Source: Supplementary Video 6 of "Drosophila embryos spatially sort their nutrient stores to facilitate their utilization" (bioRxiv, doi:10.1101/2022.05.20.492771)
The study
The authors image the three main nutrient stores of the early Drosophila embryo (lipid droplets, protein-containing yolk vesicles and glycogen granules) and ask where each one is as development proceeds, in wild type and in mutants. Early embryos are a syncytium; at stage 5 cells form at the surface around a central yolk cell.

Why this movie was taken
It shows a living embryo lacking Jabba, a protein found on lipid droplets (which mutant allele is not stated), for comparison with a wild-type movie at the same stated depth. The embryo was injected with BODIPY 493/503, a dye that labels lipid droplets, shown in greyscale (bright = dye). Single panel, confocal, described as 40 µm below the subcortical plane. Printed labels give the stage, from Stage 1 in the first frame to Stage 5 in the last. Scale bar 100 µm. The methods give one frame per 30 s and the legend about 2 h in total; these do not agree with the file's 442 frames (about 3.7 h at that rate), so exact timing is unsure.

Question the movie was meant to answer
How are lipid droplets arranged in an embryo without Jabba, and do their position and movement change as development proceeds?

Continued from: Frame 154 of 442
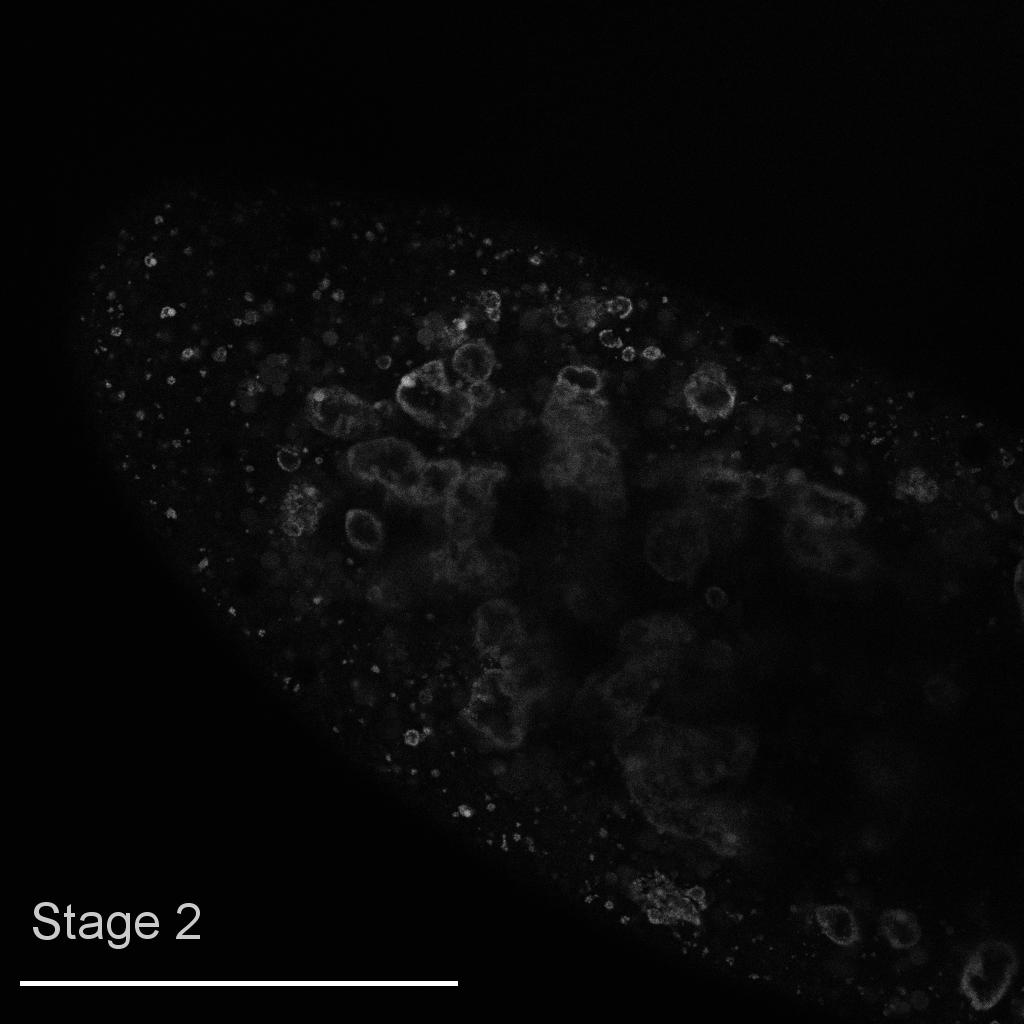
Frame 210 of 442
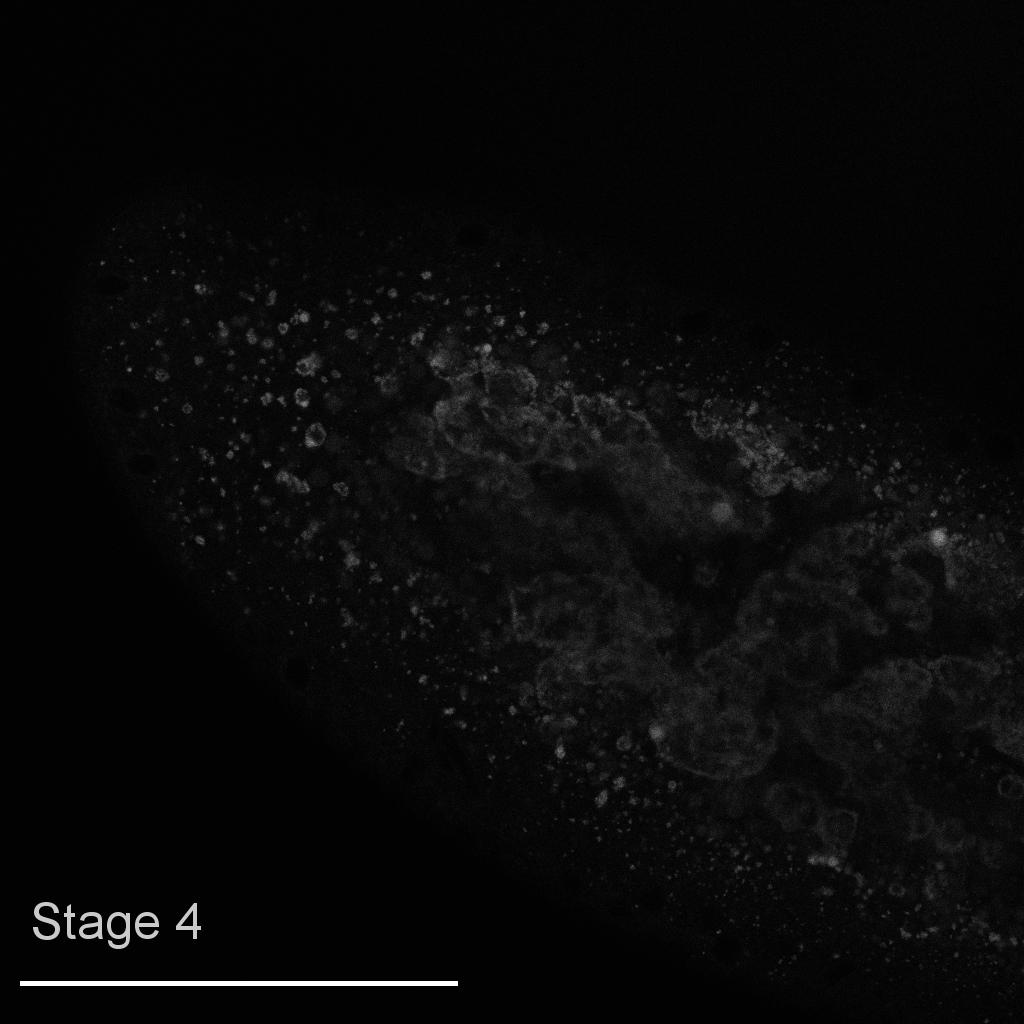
The embryo draws its lipid-coated masses away from the pole and surface in two strong pulses as it passes through stage 3 into stage 4. Around frame 163 a string of linked, many-cored bodies still runs along one flank for over 100 µm. Between about frames 173 and 183, material on both flanks moves some 18–24 µm away from the pole, and between 196 and 206 another 17–21 µm, with about 12–15 µm each time near the pole and less in the depth. The two large masses nearest the pole retreat with this flow, elongate and come to abut. Stirring has therefore not weakened; its net direction is now inward, probably still driven by the cortex at each nuclear cycle.

The interior fills with coated lobes by frame 187, darkens within about three frames near 191, then refills. Unstained discs, probably nuclei, lie beneath the surface around frames 172–184 and again after 200, but are hard to find near 192, so the yolk may heave in step with division. No pole buds form at the visible pole, so it is probably the anterior.

Fine dots and small rings now fill the outer zone and withdraw roughly 10–15 µm from the flanks. In the wild-type movie at this depth, droplets instead crowd the periphery by stage 3. Without Jabba most lipid stays on large cores, probably glycogen, and goes where they go; the dots may be droplets or small coated granules that remain free.

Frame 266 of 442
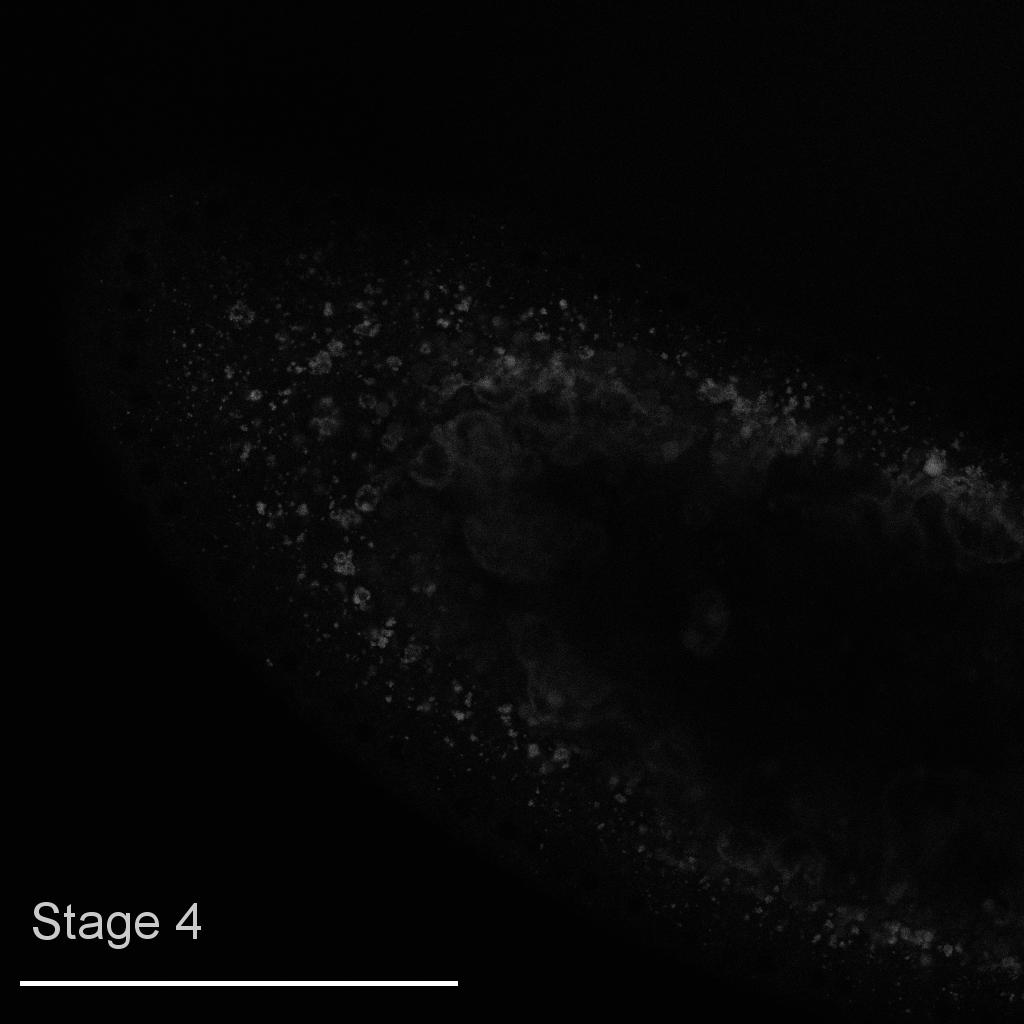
The syncytial embryo is dividing its surface nuclei in step with a heaving yolk. Round unstained discs beneath the surface, regularly spaced and almost certainly nuclei, fade by about frame 225, return closer together at roughly 11 µm spacing by 230–250, and fade again by about 255. Each fading fits a synchronous mitosis, when the nuclear envelope opens. The central masses are lost from view at about the same times: they darken within a few frames from 219, return by about 238–247 in much the same arrangement, and are nearly gone again by 262–266, leaving lipid-coated lobes around a dark interior. A smooth bright spot about 5 µm across also reappears near its old position. The losses are reversible and cell-cycle-timed, arguing against dispersal, bleaching or focus drift. The yolk of the wild-type movie also dims repeatedly in stage 4, so this heave does not need loss of Jabba.

Each heave also moves the margin. Along the flanks, dots and small rings sit about 23–29 µm deep at frame 244, then bulge outward by 5 µm or more as the centre darkens, while those at the pole tip are carried inward. Over the interval the outermost 20 µm still loses lipid signal relative to the interior. In wild type, droplets stay crowded near the nuclei at this stage. Here most visible lipid remains in compartmented, droplet-coated clumps at the yolk margin.

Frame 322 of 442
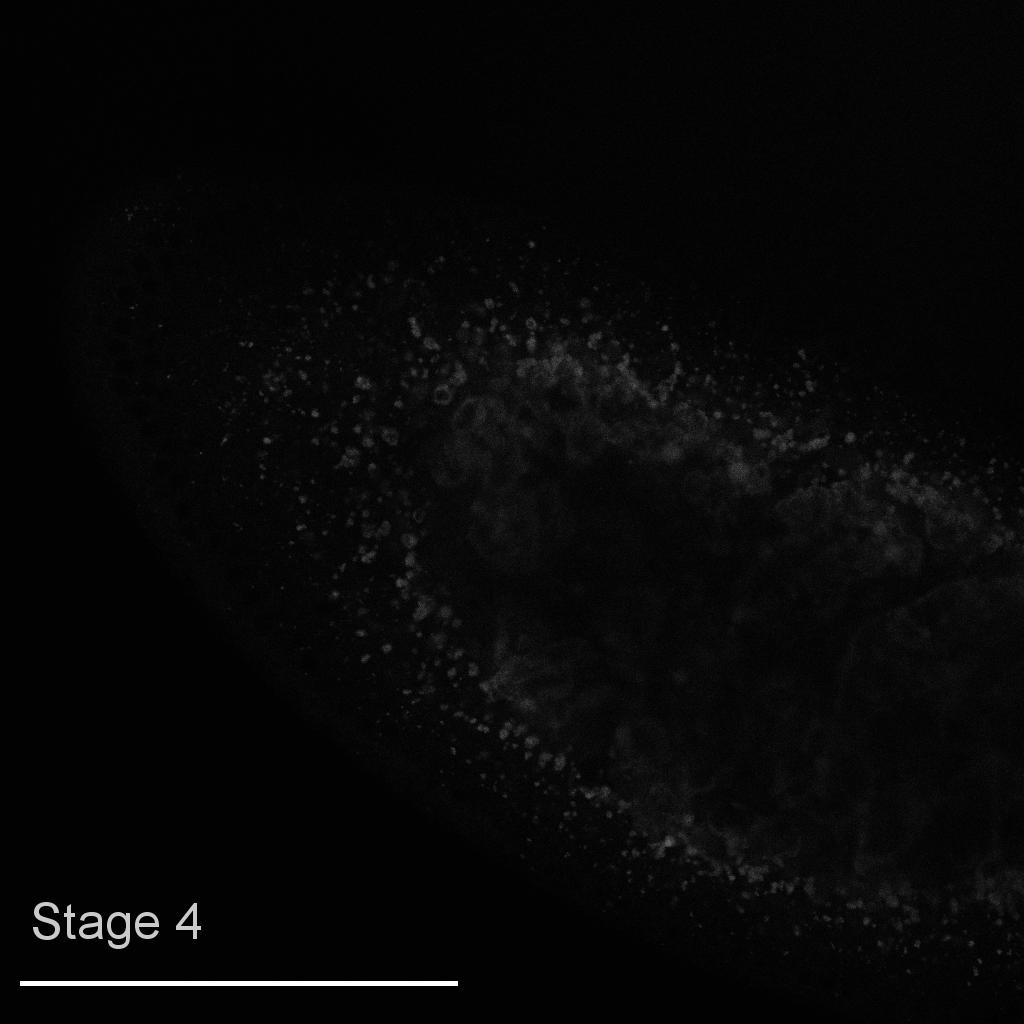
The syncytial embryo passes through a longer nuclear cycle, and its yolk keeps time with it. Unstained discs, almost certainly nuclei, return by about frame 270, now only some 8 µm apart, persist to about 307 and are mostly gone by 316–321, as expected for one interphase followed by another synchronous division. The dark interior refills with faint, lipid-lined compartments by about frame 272, brightens to frame 300, then dims in two steps, by 310 and again from about 318. This interphase is clearly longer than the last, as syncytial cycles are known to lengthen, so the yolk heave is probably driven by the cell cycle rather than by focus drift.

Near the pole, dots and rings move outward by about 15 µm between roughly frames 293 and 303, hold there, then retreat again from about 317. Most of this is undone, and the margin ends only a few micrometres deeper than at the start. The visible bodies now grade from sparse dots outside to rings of about 2–4 µm against the yolk, as if bulkier coated bodies are excluded more strongly. The coarser clusters seen there earlier are fewer, so some break-up is possible, but no fragmentation is visible. Large compartmented lobes still line the yolk, so without Jabba much of the visible lipid remains with them.

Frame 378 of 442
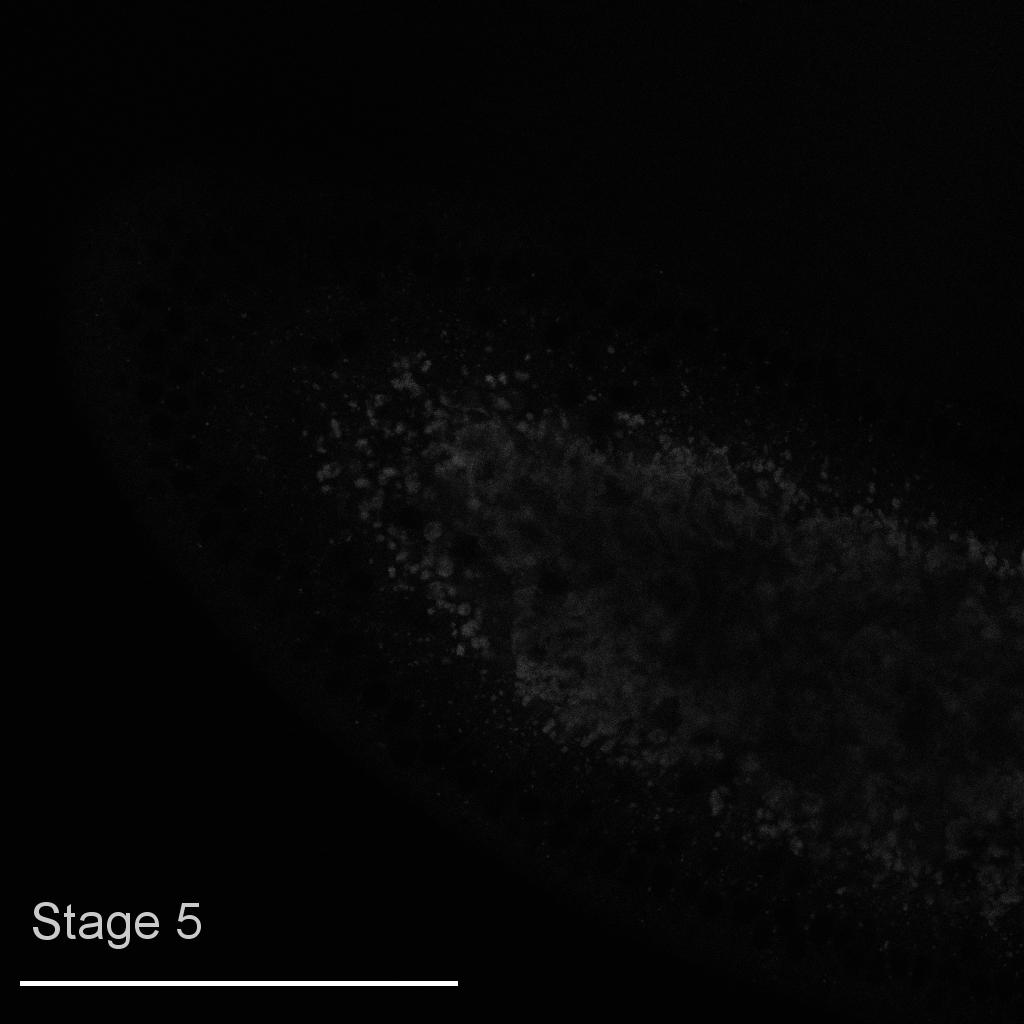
The embryo has entered stage 5 and holds its yolk and most visible lipid in the interior, away from the layer where cells are known to form. That layer is now packed with unstained discs, almost certainly nuclei, about 6–7 µm apart, closer than before the last division. The yolk darkens once more by frame 330, refills by 340 and then stays filled, as expected if its heaving stops in the long interphase of cycle 14.

The flank margins retreat by roughly 10–20 µm, much of it by frame 341. Part of this is the yolk relaxing from its last outward bulge: compared with frame 300, before that bulge, one flank has gained only a few micrometres and the other about 10. Outer dots thin. Coated bodies of about 2–5 µm still crowd the yolk margin, while large lobes give way to finer mottling, perhaps through compaction or a changed section.

In wild type, droplets shuttle both ways on microtubules and most end in the surface epithelium, whereas without Jabba they are held on glycogen granules and dragged with them into the future yolk cell; the small free fraction still moves normally [PMC10449164]. The retreat of coated bodies together with the yolk fits that mis-sorting, although individual droplet runs are not resolved.

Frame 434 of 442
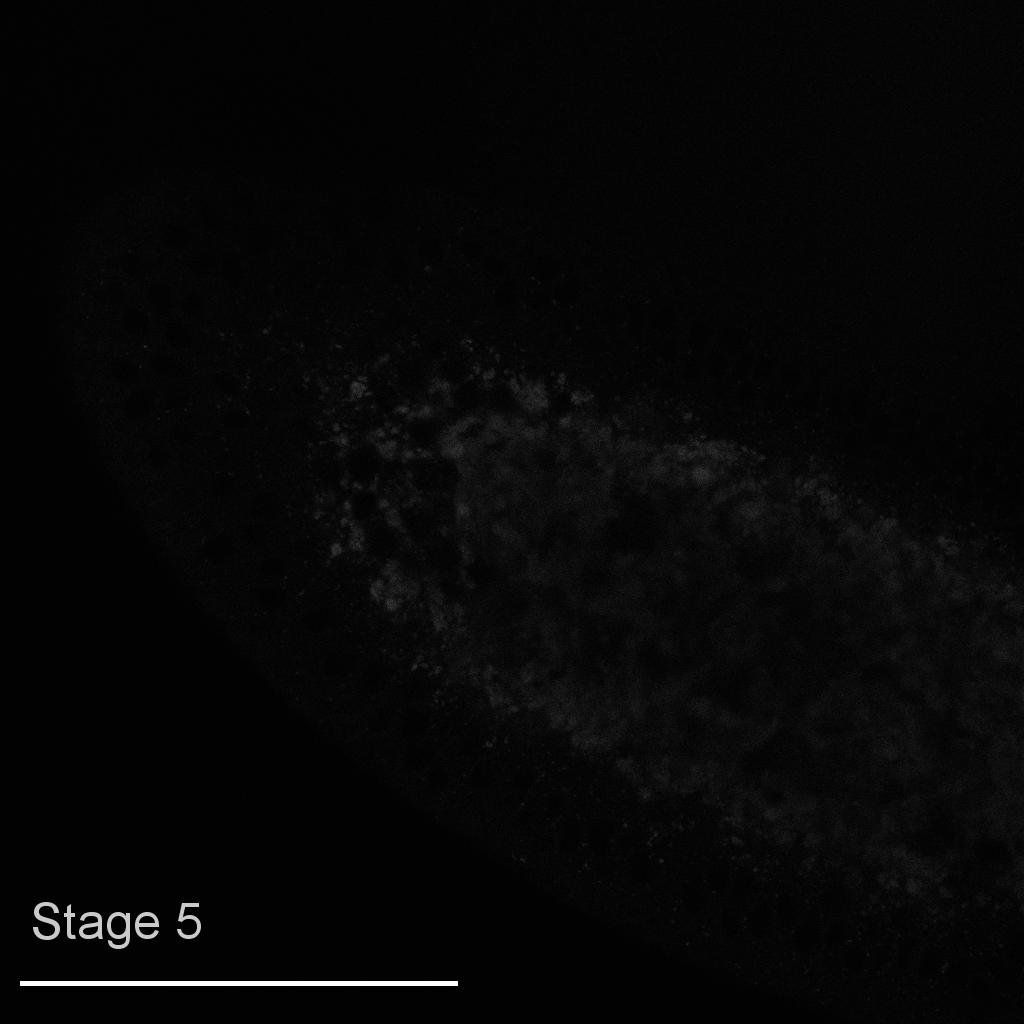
The stage 5 embryo keeps its yolk and most visible lipid in the interior, but inward clearing seems to have stalled. The flank margins mostly hold their position, and close to the pole one margin spreads outward by roughly 10 µm. The yolk also stays filled throughout, adding to the evidence that its heaving has eased.

The main change is in the droplet-coated bodies around the polar end of the yolk. Their even scatter gives way by frame 397 to patches separated by round unstained spaces, and a clump about 10 µm across that appears by frame 406 stays in place to frame 434. Regrouping around growing or rising inclusions could explain this, as could a slow change in section. The spaces, about 5–9 µm wide, might be yolk nuclei or unlabelled nutrient stores.

Along the flanks, discrete bodies blur into fine mottling as the signal dims, so droplet release cannot be inferred. Without Jabba, lipid therefore remains clustered late in the movie, despite being cleared inward.

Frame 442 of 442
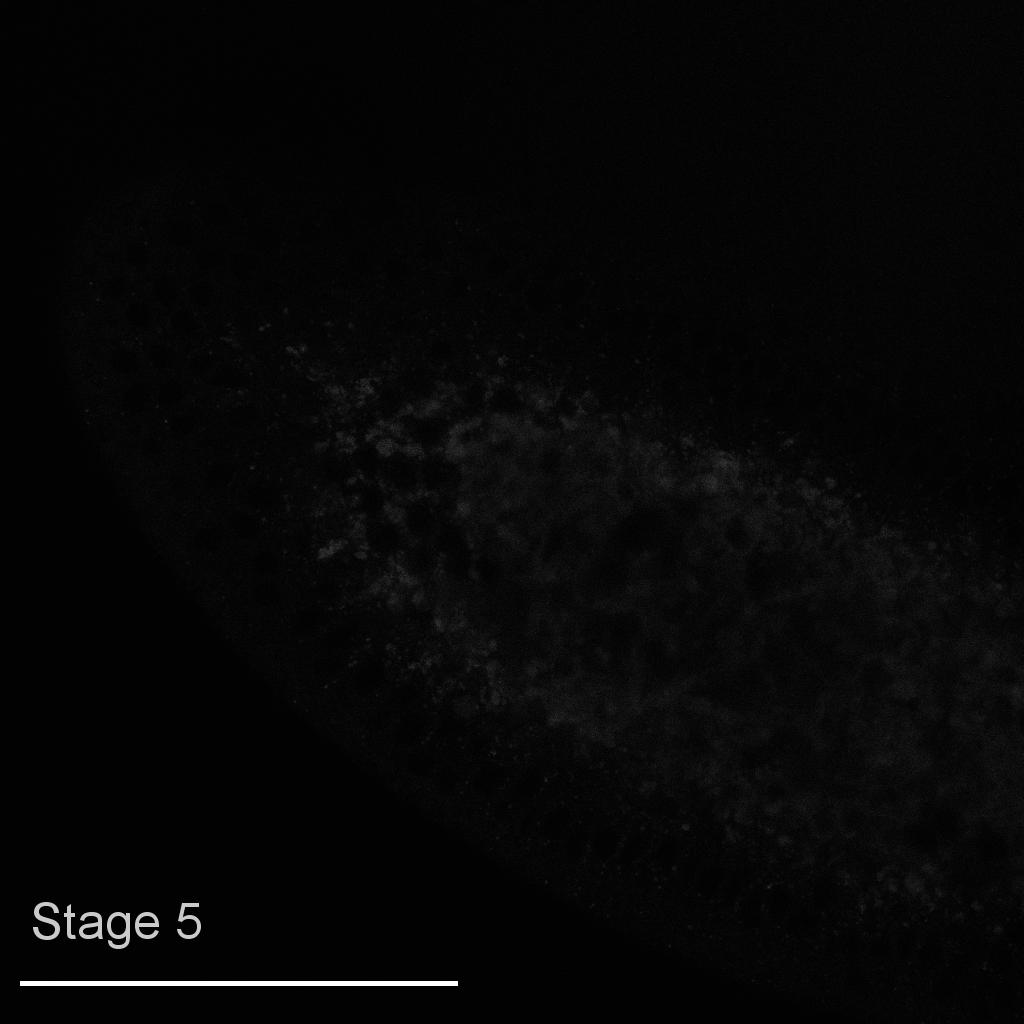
The stage 5 embryo still holds its yolk and most visible lipid in the interior, and only the polar end of the yolk is being remodelled. The clump I described as staying in place is recognisable until about frame 439, then loosens into a grainy, fainter patch. Over the same frames, a loose group of small coated bodies builds up farther along that margin. Shedding could link the two, but no body is seen crossing between them, so a slowly shifting section explains them equally well. Round unstained spaces persist near the pole, though lipid now divides them differently, so their contents are probably moving rather than fixed.

Dots also reach several micrometres farther out on one side of the pole, while the flank margins hold. In wild type, droplets move outward again around gastrulation, but this local, brief change is not evidence of that. Overall, without Jabba, lipid is cleared from the surface yet ends the movie as clustered bodies rather than a visibly dispersed droplet population.

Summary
The early *Drosophila* embryo is a syncytium that stirs and then sorts maternal nutrients. Without Jabba, BODIPY-stained lipid already coats large unstained cores at stage 1 (frame 1), many joined into chambered masses. From about frame 19 to 110 (nominally 9–55 min at 30 s per frame), the ooplasm flowed in pulses every 16–20 frames, strengthening with time, carrying flank bodies toward the visible pole and slipping partly back in between. Flow became irregular and reversed on one flank at frames 149–154, as probable nuclei first appeared near the surface. Two further pulses (frames 173–183 and 196–206, stages 3–4) then drew both flanks and the pole inward by up to about 20 µm each.

Through stage 4 the yolk darkened and refilled repeatedly (dark near frames 191–195, 224, 264 and 330), at lengthening intervals and close to the synchronous divisions seen as fading nuclear discs. The heaving stopped in stage 5 (from frame 326, about 163 min). A droplet-poor surface layer widened, and by frame 442 (about 220 min) visible lipid was mainly interior and patchy. Clumps often changed as they crossed the section; none visibly broke up. The wild-type movie pulses at nearly the same frame spacing, so 30 s per frame is more likely than a 2 h total.

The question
Without Jabba, most visible lipid sits in coats around large unstained cores rather than as dispersed droplets, with a minority in fine dots and small rings (frames 1, 70 and 108). Position and movement do change: pulsed bulk flow carries whole clumps, then lipid withdraws inward with the yolk (frames 173–378). In the wild-type movie at the same stated depth, fine droplets instead crowd the periphery during stage 2 and remain there around the surface nuclei in stage 4. The bulk flow and yolk heaving occur in both, so what differs is what the lipid is attached to. Other work finds that droplets without Jabba stick to glycogen granules and are dragged with them into the yolk cell [PMC10449164].

One dimming optical section cannot separate dispersal from depth changes, motor transport was not resolved, and opaque yolk hides the centre. One embryo per genotype, of unstated mutant allele, cannot by itself prove that Jabba loss is the cause.

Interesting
1. Lipid coats span several cores through narrow necks and keep them together during flow (frames 70 and 108). The cores are probably glycogen, as co-staining shows in fixed mutants, but whether granules fuse inside a shared coat or are only glued together is open. Live glycogen and droplet markers with Jabba re-expression would test it.

2. The flow pulses, with slow recoil (frames 19–110), and the later yolk heaves (frames 191–330) look like one clock at work. I am confident of both rhythms and fairly sure the heaves follow nuclear division; that cortical contraction drives them is a guess from wild type. Histone and myosin imaging, with myosin inhibition, would test it.

3. Smooth bright bodies about 5 µm across sit on or near some clumps (frames 70 and 210). They could be coalesced giant droplets, but similar bright spheres also appear in the wild-type movie, so they may not depend on clustering. I hold either view with low confidence; a droplet-protein marker and electron microscopy would distinguish them from dye accumulation.

